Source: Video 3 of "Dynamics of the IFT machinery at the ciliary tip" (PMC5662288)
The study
The authors film intraflagellar transport (IFT) trains and their motors in flagella of the green alga Chlamydomonas reinhardtii. Many trains crowd the flagellar tip, so they use PhotoGate: a focused laser bleaches the distal flagellum, then acts as a gate near its base to control how many unbleached trains enter.

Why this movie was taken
It is the version of the assay in which two fluorescent anterograde (tip-bound) trains are let through before the gate closes; later trains are bleached at the gate. Cells are pf18 IFT27-GFP: flagella are paralysed and stick to the glass, and GFP (grey) marks IFT27, a subunit of IFT complex B. Total internal reflection imaging, 10 frames per s, played in real time. Cyan arrows mark anterograde particles, magenta arrows retrograde (base-bound) ones; a red bar marks the gate. Scale bar 3 µm; no printed clock. The first and last frames show the flagellum in different positions; it is unsure whether the view or the cell changes.

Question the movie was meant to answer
What happens to the fluorescent signal of the two trains at the flagellar tip and afterwards?

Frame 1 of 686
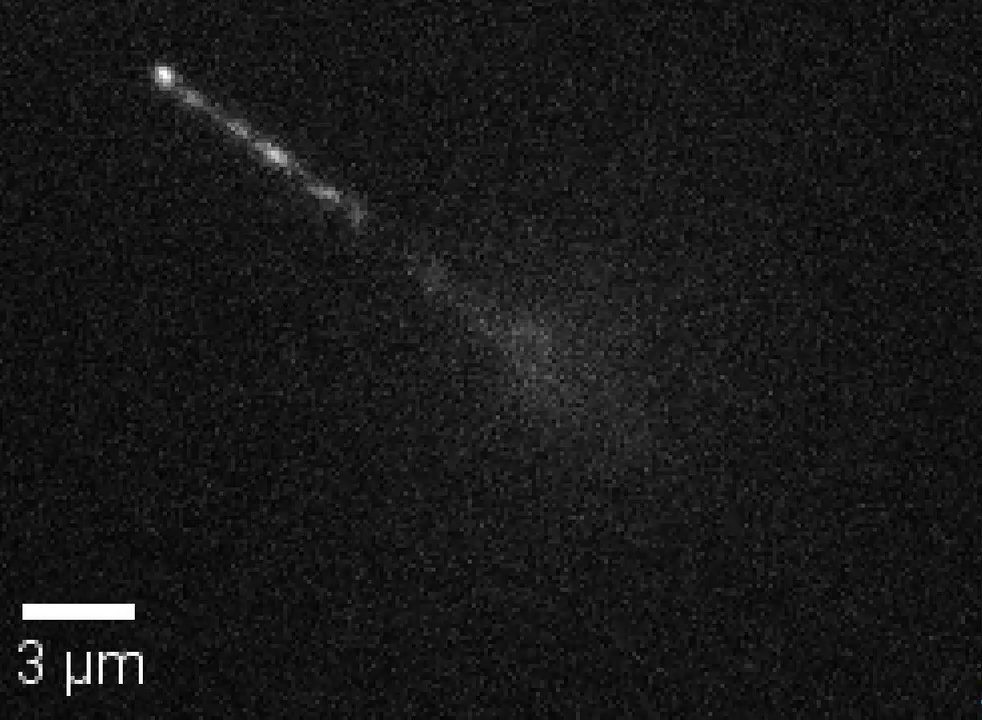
This single flagellum relies on intraflagellar transport: it has no ribosomes, so building material must come from the cell body. From other work, kinesin-2 carries trains of IFT-A and IFT-B complexes to the tip along the axonemal doublets, with dynein-1b riding along inactive. At the tip the trains are remodelled, and dynein-1b then hauls material back to the base while, in Chlamydomonas, kinesin-2 largely returns by diffusion (PMC7652414). IFT27-GFP, an IFT-B subunit, therefore reports IFT-B on trains going both ways, but not the motors.

This flagellum is loaded and unbleached. IFT27 forms several spots along roughly 6–7 µm of its glass-attached part, probably trains in transit, although one frame cannot give their direction. The brightest spot sits at the end far from the cell body, consistent with IFT-B accumulating where trains arrive and turn around. The proximal flagellum and the diffuse cell-body pool look faint, probably because they lie higher above the glass, where the evanescent excitation is weaker. The cell should have a second flagellum, but no IFT27 shows beyond the other side of the cell body, so it is either already bleached or off the glass.

Crowding hides the fate of any one train. Bleaching a distal flagellum and admitting just two fluorescent trains should show whether each returns intact or whether its IFT-B is split and mixed into several retrograde trains.

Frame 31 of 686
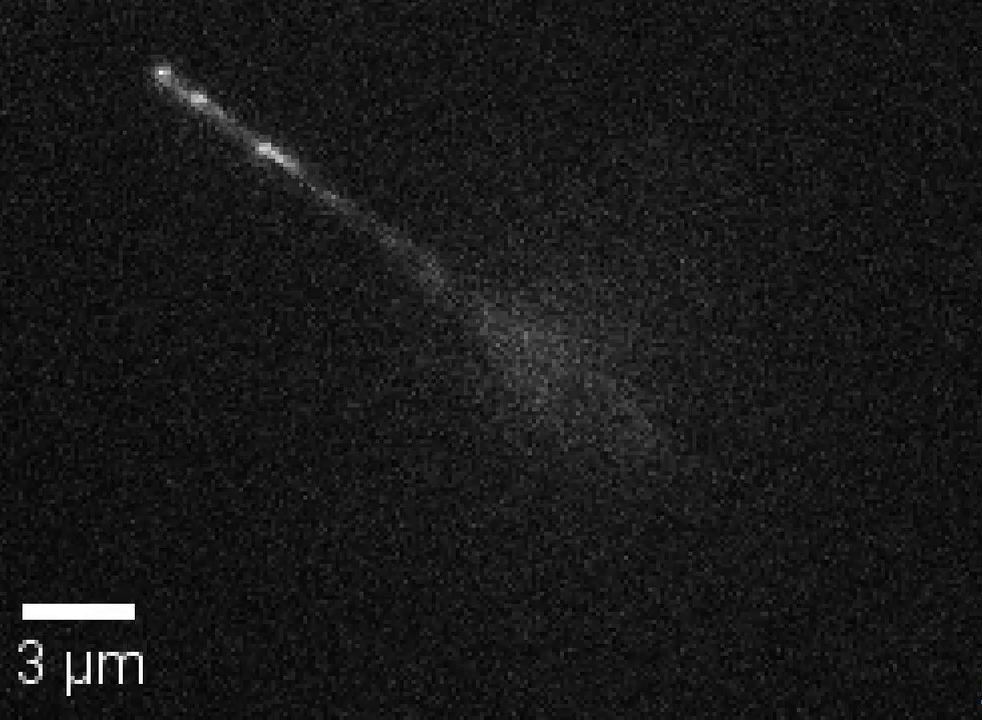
IFT is still running in the visible flagellum, with IFT27-loaded trains being redistributed along it over this 1 s. The smaller spots change position and spacing from moment to moment, and one now lies about 1 µm short of the tip. In other work, Chlamydomonas trains move at about 2.1 µm/s outward and 3.6 µm/s inward (PMC7652414), so a train could cover 2–3.5 µm in this interval. That makes it unsafe to link spots or assign their direction from these few views.

The bright spot about 3.5 µm from the tip hardly shifts, so my earlier reading of the spots as trains in transit probably does not fit this one. It may be a stalled train, or a stretch pressed closest to the glass where each passing train lights up. The tip keeps a flickering IFT-B pool, with no lasting loss. The proximal flagellum now shows as a continuous faint line to the cell body, either because it settled nearer the glass or because more trains occupy it.

A 0.2 s laser flash swamps the field midway. This flagellum keeps its IFT27 afterwards, so the beam was probably aimed elsewhere, at the cell's other flagellum.

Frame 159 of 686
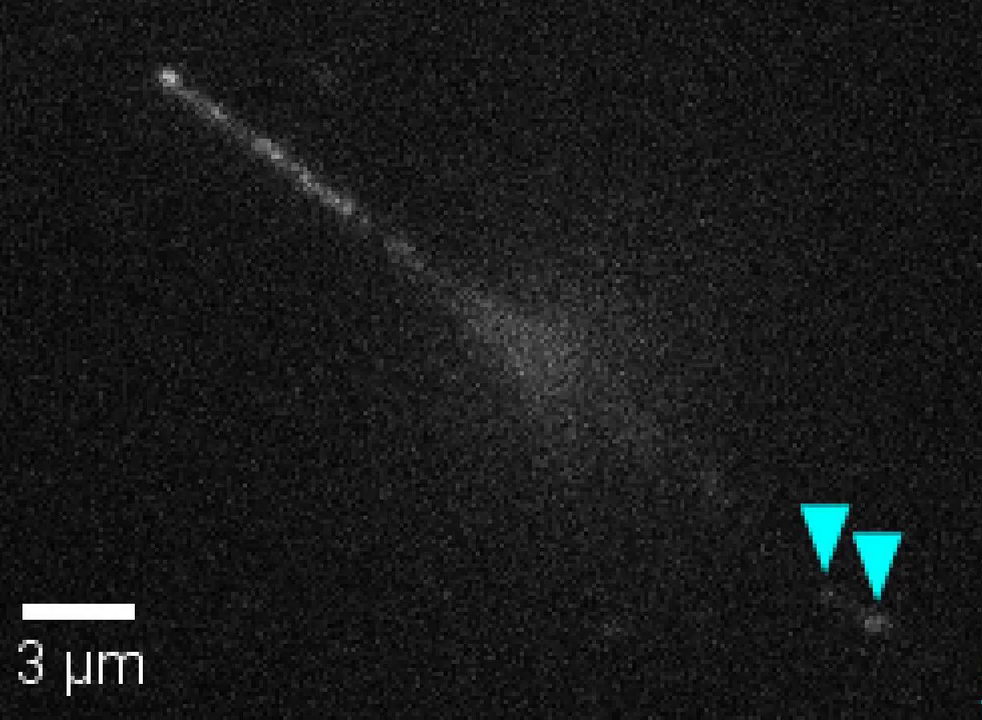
Two fluorescent IFT trains are now travelling outward along the cell's other flagellum. Both IFT27 spots, marked as anterograde, move steadily away from the cell body for more than 5 µm while keeping a spacing of about 1.6 µm; the leading one is about twice as bright. That fits separate trains, each probably hauled by its own kinesin-2 motors at a matched speed. Both run at about 2.0–2.1 µm/s, the usual outward speed for Chlamydomonas IFT (2.1 µm/s; PMC7652414).

The dark stretch around them probably reflects bleaching of IFT27 already there; a laser flash came before they appeared, although nothing shows this flagellum bright beforehand. A third IFT27 spot follows about 4 µm behind them, nearer the cell body, and also moves outward, so it is a later train still to be stopped. The flagellum I described earlier is the untreated sister, not the one to be tested. It still holds many spots and a bright tip pool, so it serves as an unbleached comparison. The two trains have not visibly stopped or turned back, so their fate at the tip remains open.

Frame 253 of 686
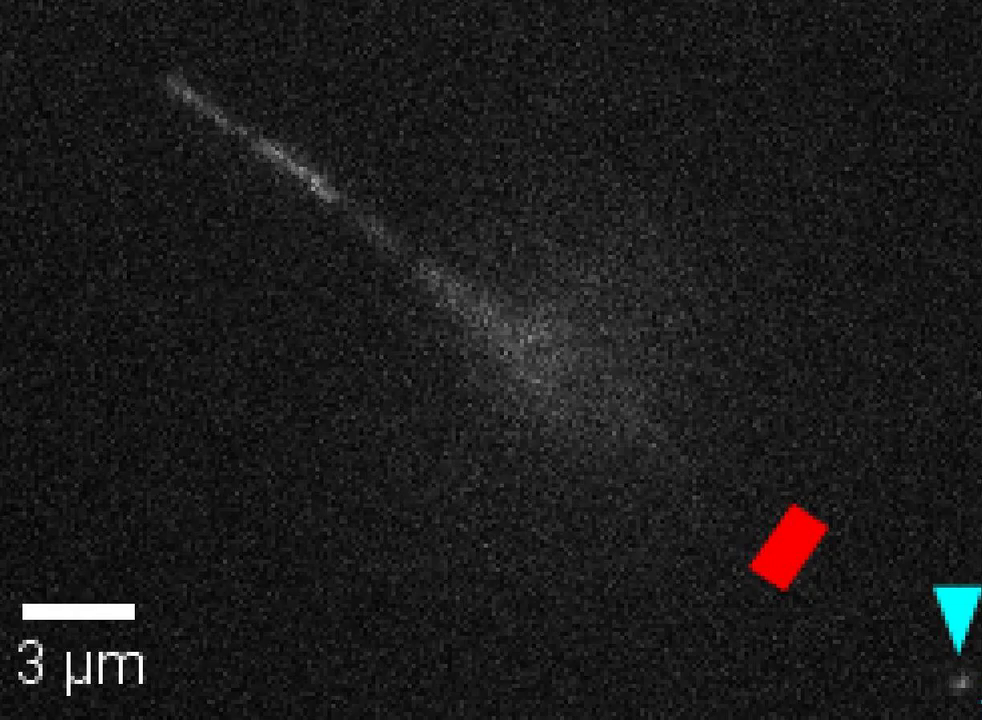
The two trains have delivered their IFT27 to the flagellar tip, where it is now held. The leading train stops at the end of its track; the trailing one, about 1.6 µm behind until then, keeps its speed of about 2 µm/s and catches up roughly half a second later, leaving one compact spot. That spot stays put for about 1 s, which fits arrival at the end of the track rather than slow transport. Tip remodelling is probably under way: in other work, trains disassemble here, kinesin-2 is released and dynein-1b is activated before IFT-B leaves. The frames cannot show whether the trains have mixed or merely lie closer together than light can resolve.

The gate is now marked about 6 µm short of this spot and fires about once a second. The third outward train had come within about 2 µm of it on the cell-body side, and vanishes at the first firing, as expected if later trains are bleached there. The sister flagellum keeps its many spots. A very faint, unmarked patch of IFT27 lies about 1.2 µm short of the tip; it is too weak to tell IFT-B left behind on arrival from an early, tiny return.

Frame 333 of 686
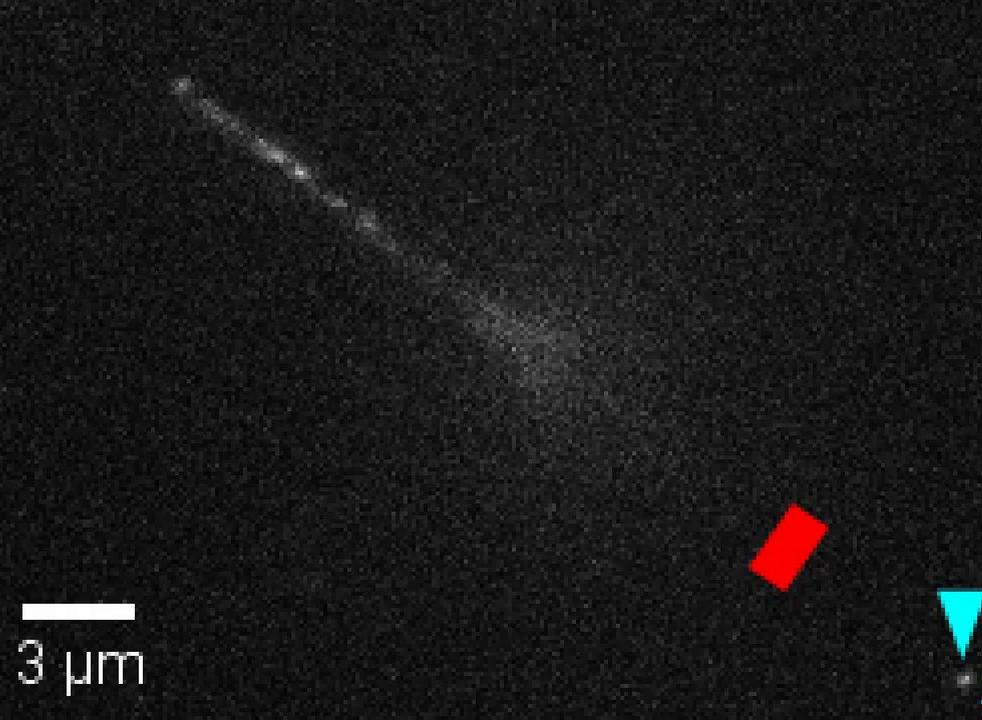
The flagellar tip is still holding the IFT27 brought in by the two trains, so return transport of this labelled material has not clearly begun. The compact spot stays at the end of the flagellum throughout; it dims and recovers, and ends at least as bright as before, so the dimming is probably flicker rather than lasting loss. No distinct IFT27 spot travels between tip and gate; only the very faint patch close to the tip lingers and fades.

Meanwhile, a faint IFT27 spot moves outward for about 1.5 µm on the cell-body side of the gate, at close to 2 µm/s, and after the next gate flash nothing emerges beyond, as expected if this later train was bleached there. The sister flagellum keeps rearranging its spots, so IFT continues in this cell and the pause is specific to the tip.

The dwell now totals nearly 4 s. IFT-B probably waits here while trains are remodelled and dynein-1b becomes active, but IFT27 alone cannot show those steps.

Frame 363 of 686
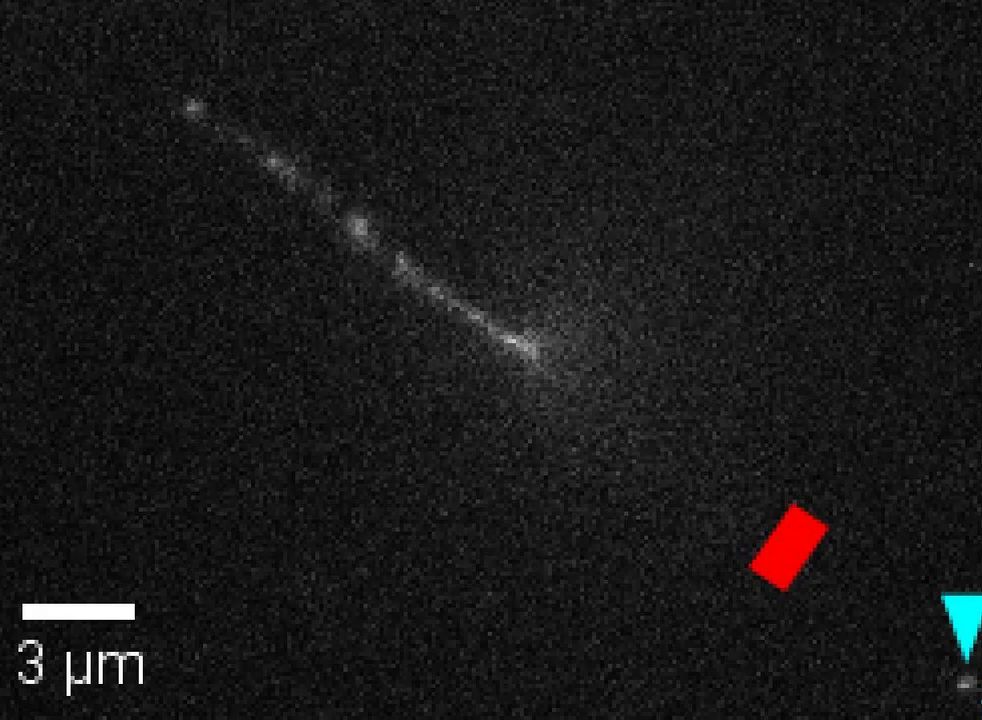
The flagellar tip still holds its labelled IFT-B. The IFT27 spot stays at the end of the flagellum and no travelling spot appears between it and the gate, so return transport has not visibly started. The tip spot is dimmer just after the gate laser fires in a brief, field-wide flash, but recovers within a few tenths of a second, so this is flicker or a slight tilt away from the glass rather than bleaching or IFT27 leaving unseen. The flash bleaches trains entering near the base, keeping the tested stretch dark.

The sister flagellum also moves: its tip shifts about 0.6 µm and its shaft bends slightly, while several spots shift toward the cell body by more than the tip does, as returning trains would. Its proximal part becomes a sharp line, probably because it settles closer to the glass. Since pf18 flagella cannot beat, the cell is probably shifting through surface adhesion. In other work, trains paused on adhered membrane proteins let dynein-1b pull the cell along (PMC3679542).

The dwell is now nearly 5 s.

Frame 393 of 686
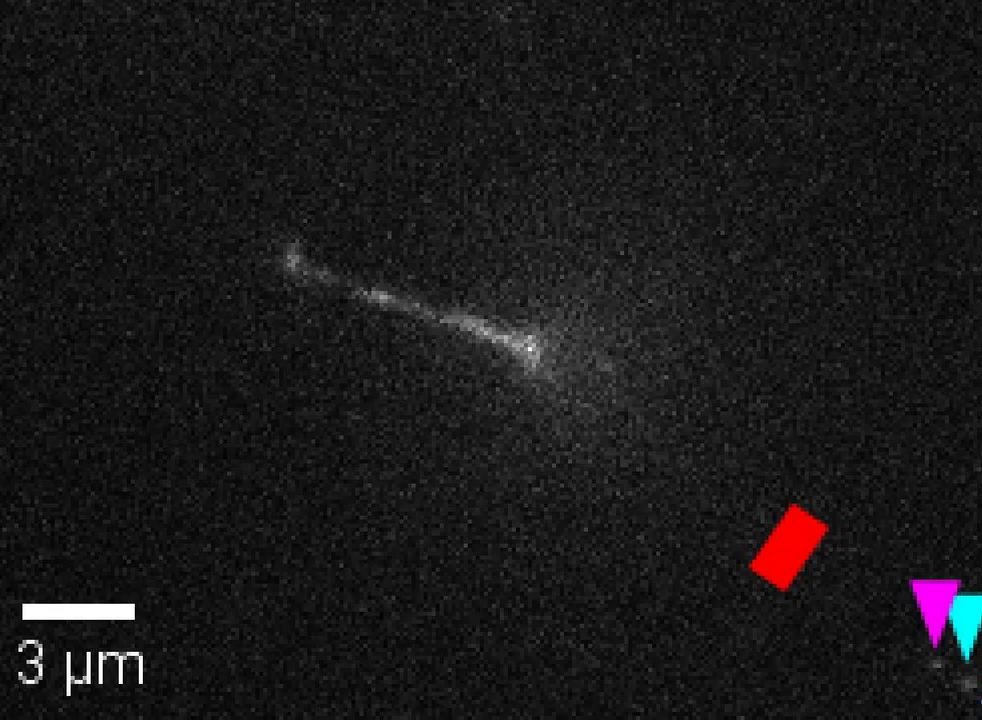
Return transport of the labelled IFT-B has begun. A faint IFT27 spot, marked as retrograde, now lies about 1 µm toward the cell body from the tip, while a brighter spot remains there. Only part of the load has left, so the IFT27 pool has been split, probably with one part on a train pulled by dynein-1b. This first departure comes about 5.4 s after both trains had arrived. One fragment cannot show whether IFT27 from both trains has mixed.

After another gate flash, the sister flagellum is visible for only about 2 µm from its base, then out to nearly 7 µm within about 0.7 s, along a swung axis. It probably peeled off the glass and is settling again, since bleaching cannot change its angle. The visible front advances at about 7 µm/s, more than three times the usual outward train speed, so refilling of a bleached shaft by incoming trains cannot explain it.

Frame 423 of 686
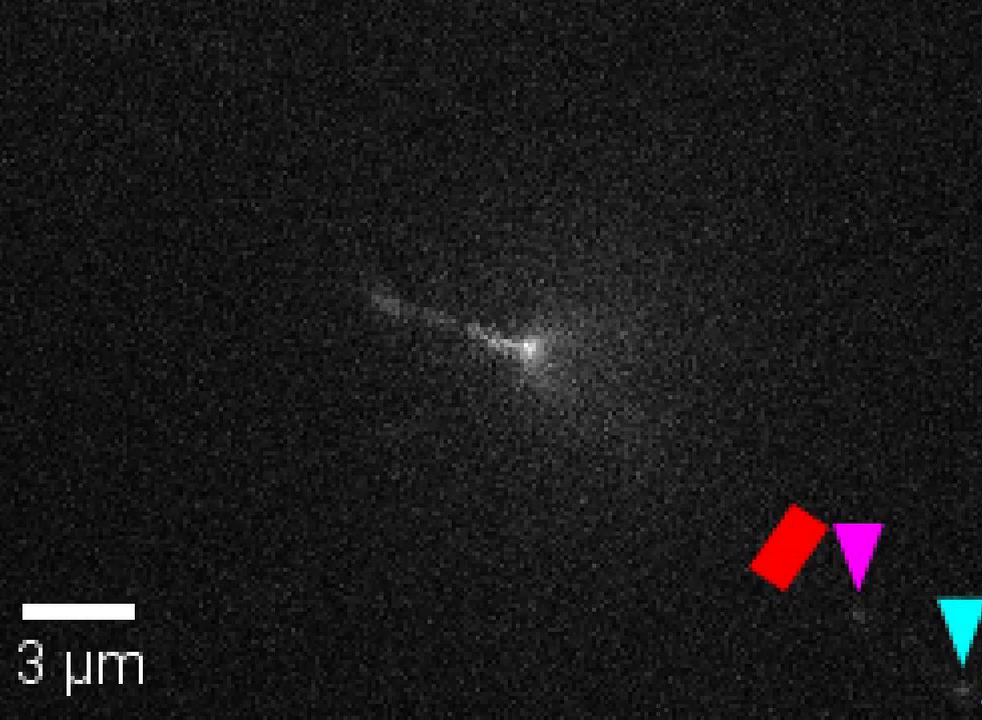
Return transport is now clear: part of the labelled IFT-B is being carried toward the cell body while the rest stays at the tip. The faint retrograde IFT27 spot moves about 2.6 µm basewards in 1 s, ending roughly 3.4 µm from the tip and more than halfway to the gate. This sustained one-way travel fits a train, probably pulled by dynein-1b, better than diffusion. It averages about 2.6 µm/s and roughly 3 µm/s in the last third, faster than the two trains went out and close to the retrograde speeds reported in Chlamydomonas (about 3.6 µm/s; PMC7652414). The IFT27 still at the tip means the load did not leave all at once, but one returning fragment cannot reveal whether the two trains mixed.

The sister flagellum fades from its tip to about 4–4.5 µm, gradually and well after a gate flash, so its distal part is probably lifting off the glass. At the same time its outermost clear IFT27 spot moves about 2 µm inward at some 3 µm/s, as a retrograde train would.

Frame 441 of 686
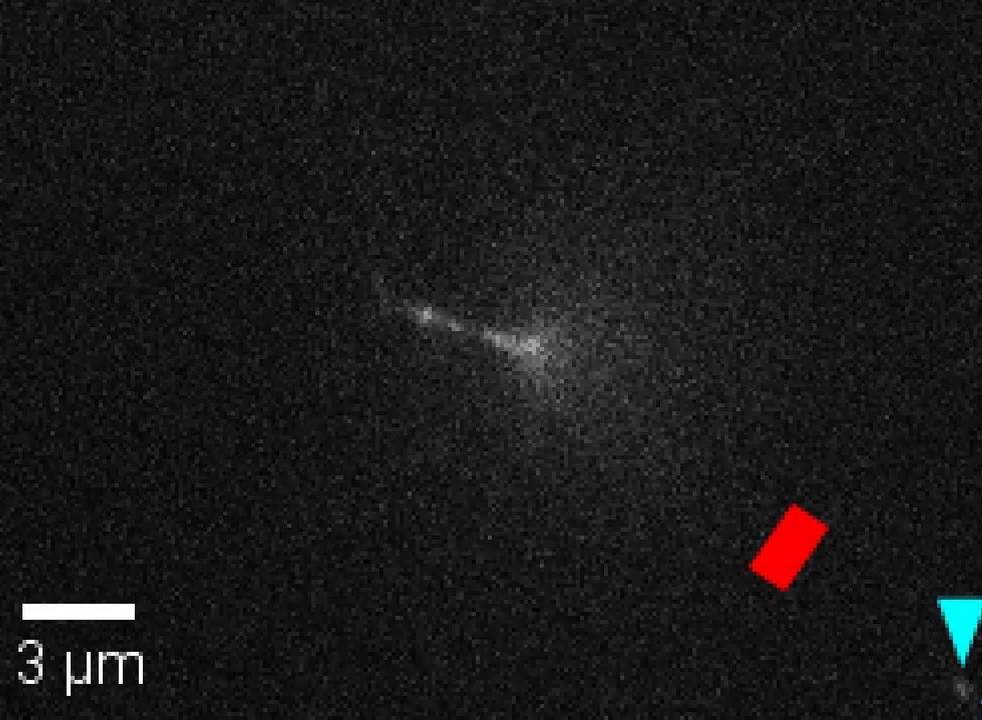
The first retrograde load has dropped out of view, while the flagellar tip still holds the rest of the labelled IFT-B. The returning IFT27 spot was about 2.5 µm short of the gate when a gate flash swamped the field, and it is no longer visible or marked afterwards. At 2.5–3 µm/s it would have covered only about 1.5–1.8 µm by now. It may have sped up, but more probably so few IFT27 copies faded into the background, through bleaching by stray gate light or a slight rise from the glass; its arrival at the base was not seen.

The tip spot stays in place, within its earlier flicker. The remaining IFT27 is therefore still waiting, so at least one later departure is needed to clear it.

The sister flagellum keeps a bent distal end. A bright IFT27 spot about 3 µm from its base barely moves over 0.2 s, too short a time to tell a paused train from a slowly moving one or from local contact with the glass.

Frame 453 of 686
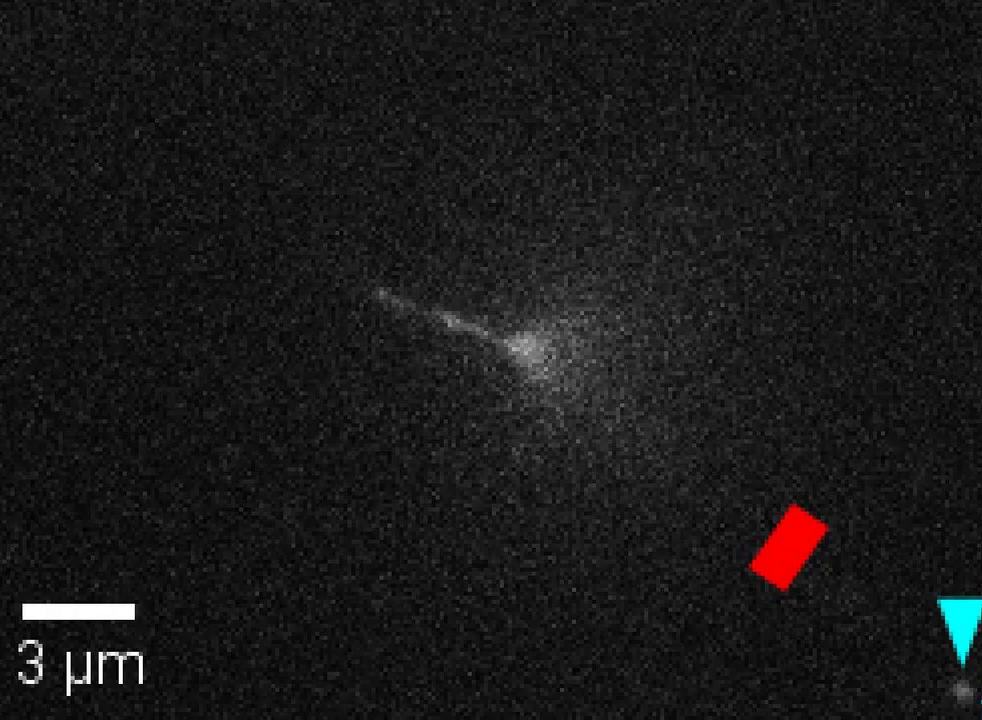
The flagellar tip is still holding back the rest of the labelled IFT-B, so no second return trip has visibly begun. The IFT27 spot stays at the end of the flagellum, dimming and recovering within its earlier flicker, and no spot appears between it and the gate. The remaining IFT27 has now waited nearly 8 s since arrival, and a little over 2 s since the first load left. Release is therefore staggered, probably because each return train must separately assemble and activate dynein-1b, although IFT27 alone cannot show this.

The sister flagellum's bent end straightens, and IFT27 now shows to about 4 µm from the base, probably because this part settled nearer the glass. The bright spot on its shaft stretches into a streak, then shows up about 0.7 µm closer to the base. Over 0.4 s that is about 1.7 µm/s, slower than most retrograde trains but within reach of one, so an inward-moving train now fits better than a paused one, although one train may simply have replaced another.

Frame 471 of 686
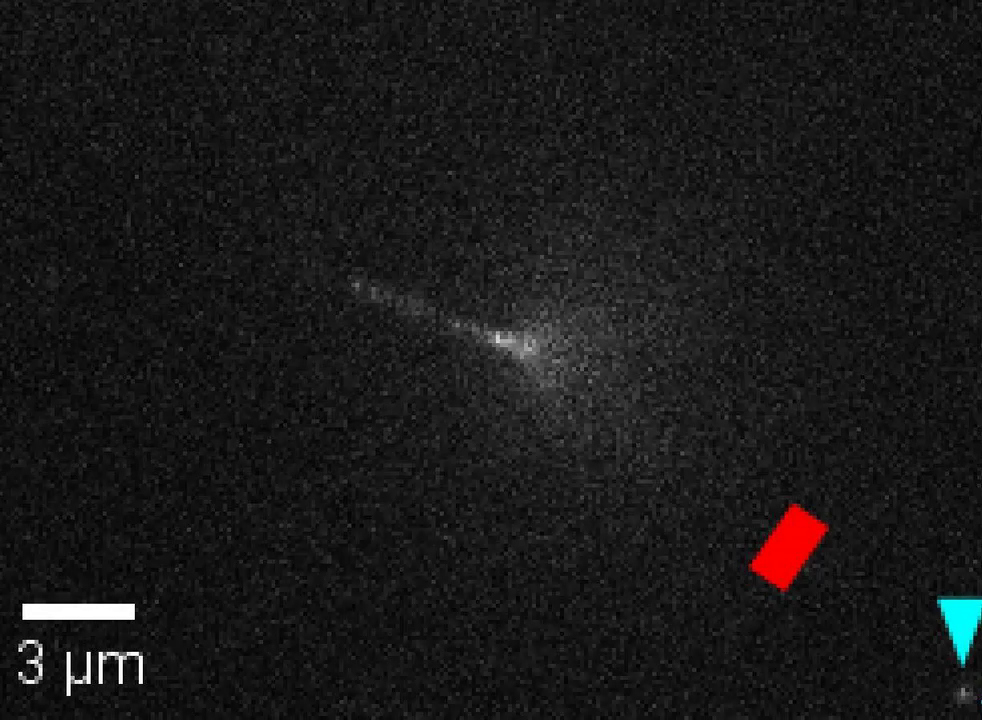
The flagellar tip still retains part of the labelled IFT-B, with no second return train visible. The IFT27 spot stays at the end of the flagellum and nothing appears between it and the gate, about 8.3 s after arrival. After another gate flash, the spot looks weaker than just before. It dimmed and recovered after an earlier flash too, so stray bleaching, flicker or a slight lift from the glass are as likely as a few IFT27 copies leaving undetected. The dimming alone is not evidence of a second departure.

The sister flagellum keeps running IFT, its IFT27 shifting from several spots along the shaft to a bright spot about 0.8 µm from its base, although individual trains cannot be linked. Its visible length reaches faintly to about 6.5 µm after the flash, then about 5 µm, probably as its distal part settles on and lifts off the glass. Its IFT27 persists after the flash, which again argues against the flash emptying it of fluorescent trains.

